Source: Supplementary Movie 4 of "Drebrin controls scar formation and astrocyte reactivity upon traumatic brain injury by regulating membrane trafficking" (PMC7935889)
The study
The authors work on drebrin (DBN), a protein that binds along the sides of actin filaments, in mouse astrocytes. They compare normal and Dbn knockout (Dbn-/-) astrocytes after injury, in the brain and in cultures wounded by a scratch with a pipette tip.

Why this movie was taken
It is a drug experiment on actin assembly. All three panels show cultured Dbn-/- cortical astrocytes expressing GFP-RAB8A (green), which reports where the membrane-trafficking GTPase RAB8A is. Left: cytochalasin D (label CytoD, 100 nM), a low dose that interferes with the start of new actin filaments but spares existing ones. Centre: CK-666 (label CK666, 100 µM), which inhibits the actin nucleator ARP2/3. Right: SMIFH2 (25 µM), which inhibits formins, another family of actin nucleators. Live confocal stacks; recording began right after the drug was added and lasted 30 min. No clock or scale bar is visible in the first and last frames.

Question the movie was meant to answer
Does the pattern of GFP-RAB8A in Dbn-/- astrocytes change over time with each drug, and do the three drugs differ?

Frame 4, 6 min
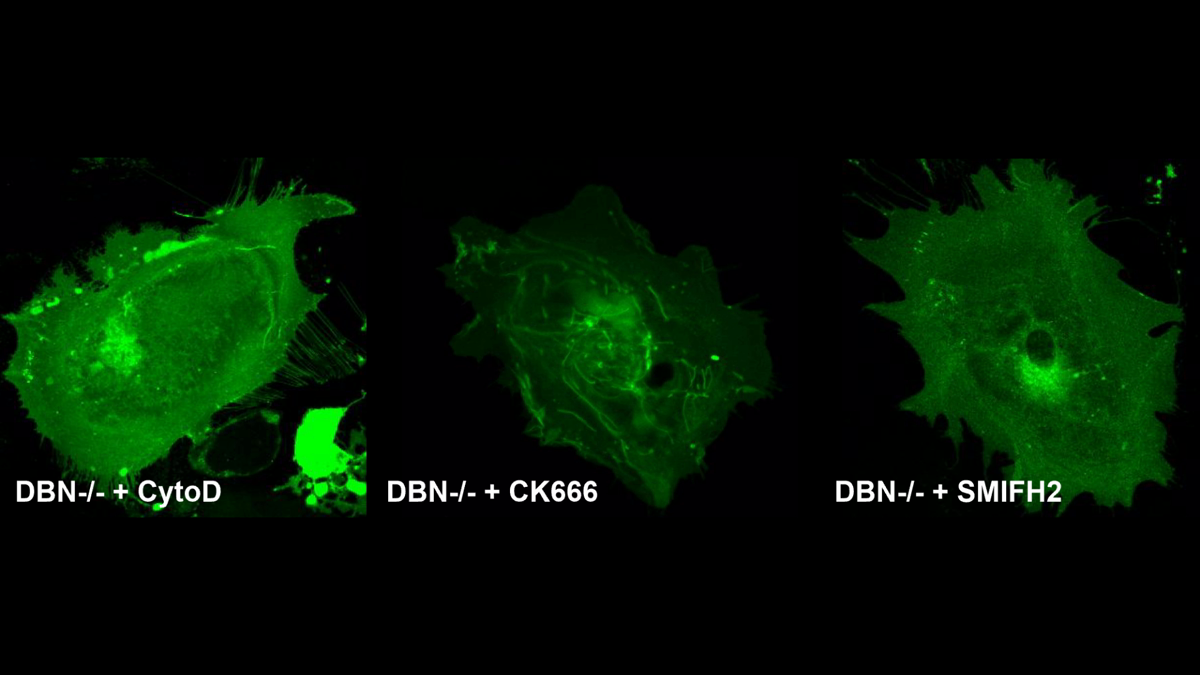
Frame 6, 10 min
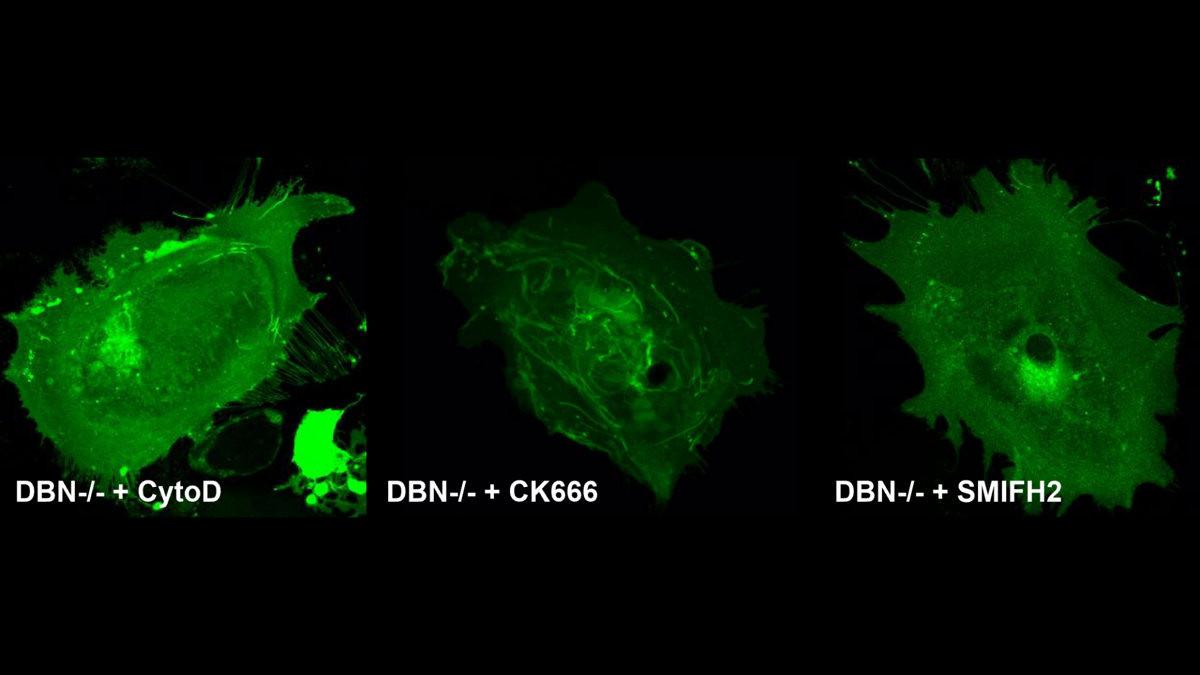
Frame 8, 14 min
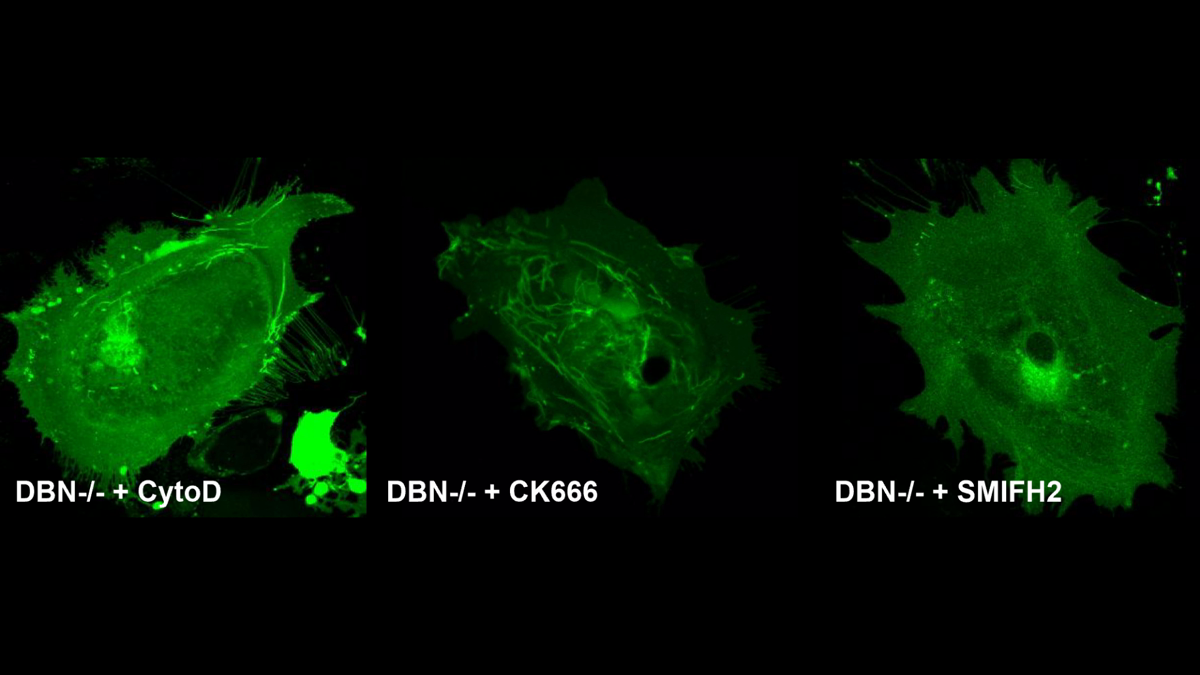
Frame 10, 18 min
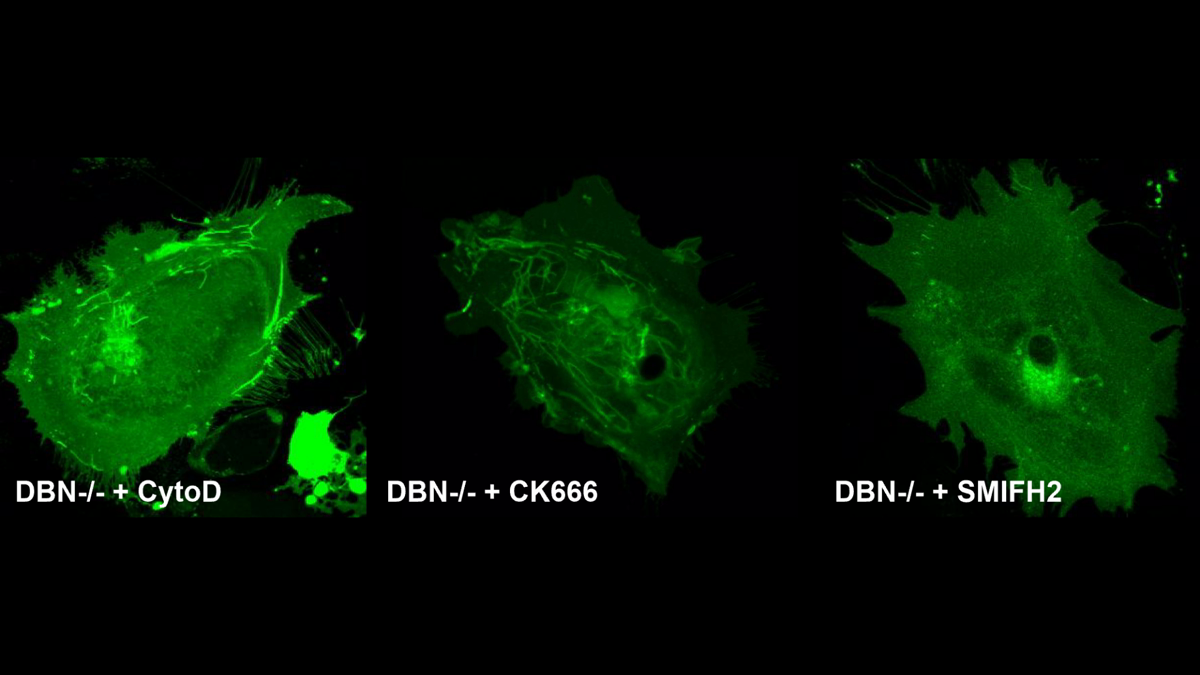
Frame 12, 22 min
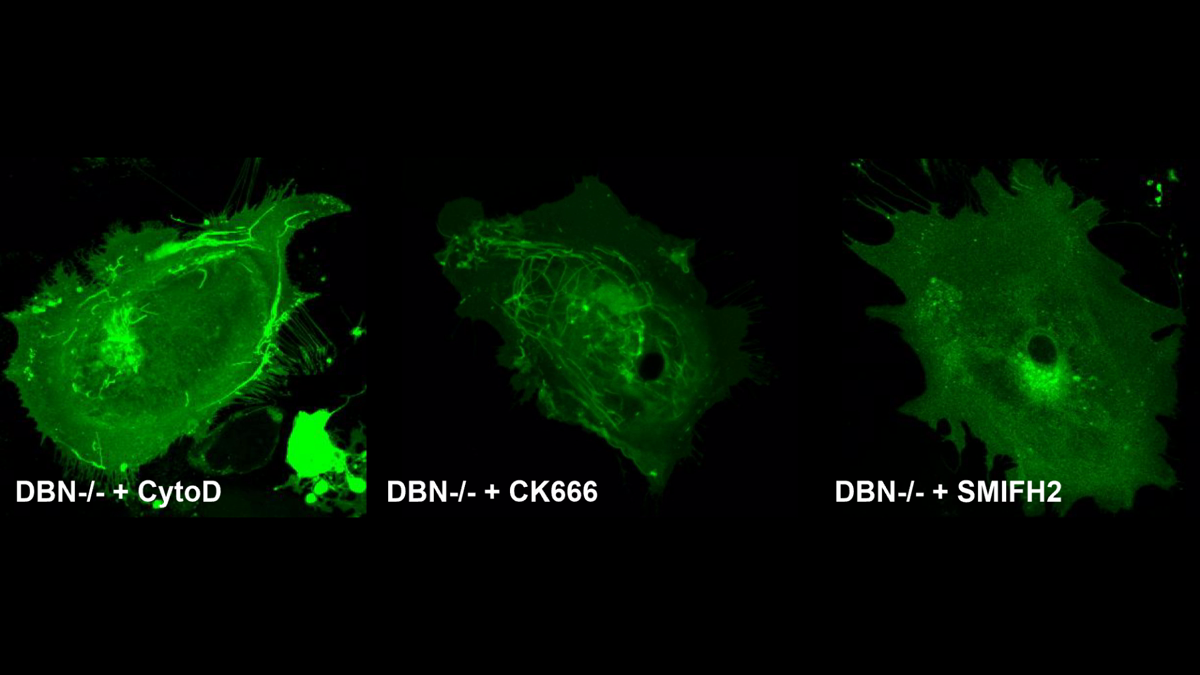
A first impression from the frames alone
Tubulation starts at one peripheral hot spot and reaches the central cluster about ten minutes later. Seen: thin tubules appear at 4-6 min where the curved flank meets the fibre-bearing margin. Short tubules crowd at this same spot at 8-10 min and extend both ways along the edge at 12-16 min. The central RAB8A cluster sprouts strongly only at about 16-18 min, and forked tubules appear near the lower margin at about 24-30 min. Known: RAB8A can mark tubules that carry recycling cargo and can come from peripheral as well as pericentrosomal membranes. Inference: the first tubules are probably not drawn from the bright central pool. They may form from plasma-membrane-derived or peripheral endosomal membrane where actin assembly or membrane tension falls first. A uniform drug effect on one central source would predict the reverse order.

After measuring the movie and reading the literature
Drug-induced tubules appear first on one side
In the single drebrin-lacking astrocyte filmed with cytochalasin D, new RAB8A tubules appeared within 4–6 minutes at two separate places on one side of the cell, several minutes before the bright central store sprouted strongly, but the opposite edge was as late as the centre and the cell given CK-666 did not show the same order.

The tests that would settle where these tubules come from cannot be run here: there is one cytochalasin D cell, flattened, sampled every 2 min, with no surface, actin or microtubule marker. The one cross-cell test available, onset mapping in the CK-666 cell, went against a general edge-first rule: zone medians were 10–12 min everywhere with frame 1 as baseline, with no stable order when the baseline changed. The order is therefore 1 of 1 CytoD cells and 1 of 2 responding cells.

Within that cell the order is real. New tubules are visible at 4 min and clear by 6 on the right side, crowd at the flank/fibre junction at 8–10 min and thicken along the margin from 12 min; the central cluster sprouts strongly at 16–18 min. By 14 min, 35 of 78 tiles in the right edge band have lasting tubules, against 6 of 62 in a ring around the cluster with similar background. The SMIFH2 cell stays near zero in the same detector.

Much of the first reader's wording fails. A second tubule appears at the upper right shoulder at the same time, about 88 px from the junction, so there is no single hot spot. Half of the earliest tiles lie 30 px or more from any edge. The left edge is as late as the centre: 5 of 108 tiles by 14 min, median 20. And the cluster is not silent for ten minutes: a looped strand at its apex is there from the first frame and branches at 6 min, with first onset nearby at 6–8 min. Detection also favours the lamella: synthetic tubules were found in 57/60 trials there and 41/60 in the cluster, and local sharpness on the right rose over time.

The best reading is local release of tubulation at several sites with different delays, one side first. A local membrane source is plausible: puncta line the margin first, and under CK-666 Movie 7 shows tubules on edge-located membrane, as the authors say. A cause such as lower tension or weaker actin is untested.

The paper gives endpoint images and counts only for CytoD. That cytochalasin D induces Rab8 tubules and that Rab8 tubules form from the cell edge within minutes of a fall in tension are published. What is left is a within-cell order in one cell. The authors' other fifteen treated cells would decide it.

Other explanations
1. Visibility bias or focus: about 15% as the whole explanation, and a likely contributor. For: spike-in loss in the cluster, apex strand from 0 min, sharpness change on the right. Against: the ring round the cluster, with near-matched background, is also late, 6/62 v 35/78 tiles by 14 min.
2. GFP-RAB8A recruited onto existing unlabelled tubules: about 15%. For: tubules appear long within one 2-min interval. Against: ends and branches go on growing and margin puncta come first.
3. Carriers travelling from the centre: about 5%. For: 2-min sampling would miss them. Against: none visible crossing at 0–6 min.
4. A wave from one hot spot to the centre: under 5%. Against: two simultaneous origins, and the region between stays near baseline until about 22–26 min (interior control).
5. Drug reaching the right side first: under 5%, not testable; diffusion over about 100 µm should take seconds (general knowledge).

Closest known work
Nearest: PMC7935889 (source, opened): peripheral RAB8A vesicles tubulate inward under CK-666. Differs: other drug, no comparison with the central pool.
PMC7199855 (opened at passages): states that Rab8 tubules, like WDR44 tubules, are induced by cytochalasin D and need microtubules, citing Hattula 2006 (not opened), and that CytoD was proposed to accelerate macropinocytosis and feed recycling endosomes. Differs: HeLa, 0.5 µg/ml, 30 min endpoint, no onset order.
PMC5358338 (opened at passages): Rab8-positive tubules form live from the cell edge; lowered membrane tension gives Rab8/GRAF1 vesicles and tubules with a peak at 4 min. Differs: osmotic, HeLa, no actin drug.
PMC8113518 (opened at passages): Rab8A with JRAB on tubular endosomes, perinuclear; no actin-drug result in the passages read.
PMC11980590 (abstract only): Rab8 on long tubular membranes.
LEFT AS NEW: only the within-cell order of onset under low-dose CytoD, in one cell.

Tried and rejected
Ridge length without baseline subtraction: too noisy at the cluster. Single-source wave: rejected by the second simultaneous origin. Edge-first order: rejected by the late left edge and by early mid-lamella tiles. CK-666 panel as a repeat: measured and failed; also weakened by blur/shift between its first two frames and central tubules already present at 0 min. Movie 7 for onset timing: title card hides drug addition. Global drift, bleaching and repeated frames: rejected. Brightness alone: not sufficient, by the ring comparison, though weak core tubules would be missed.

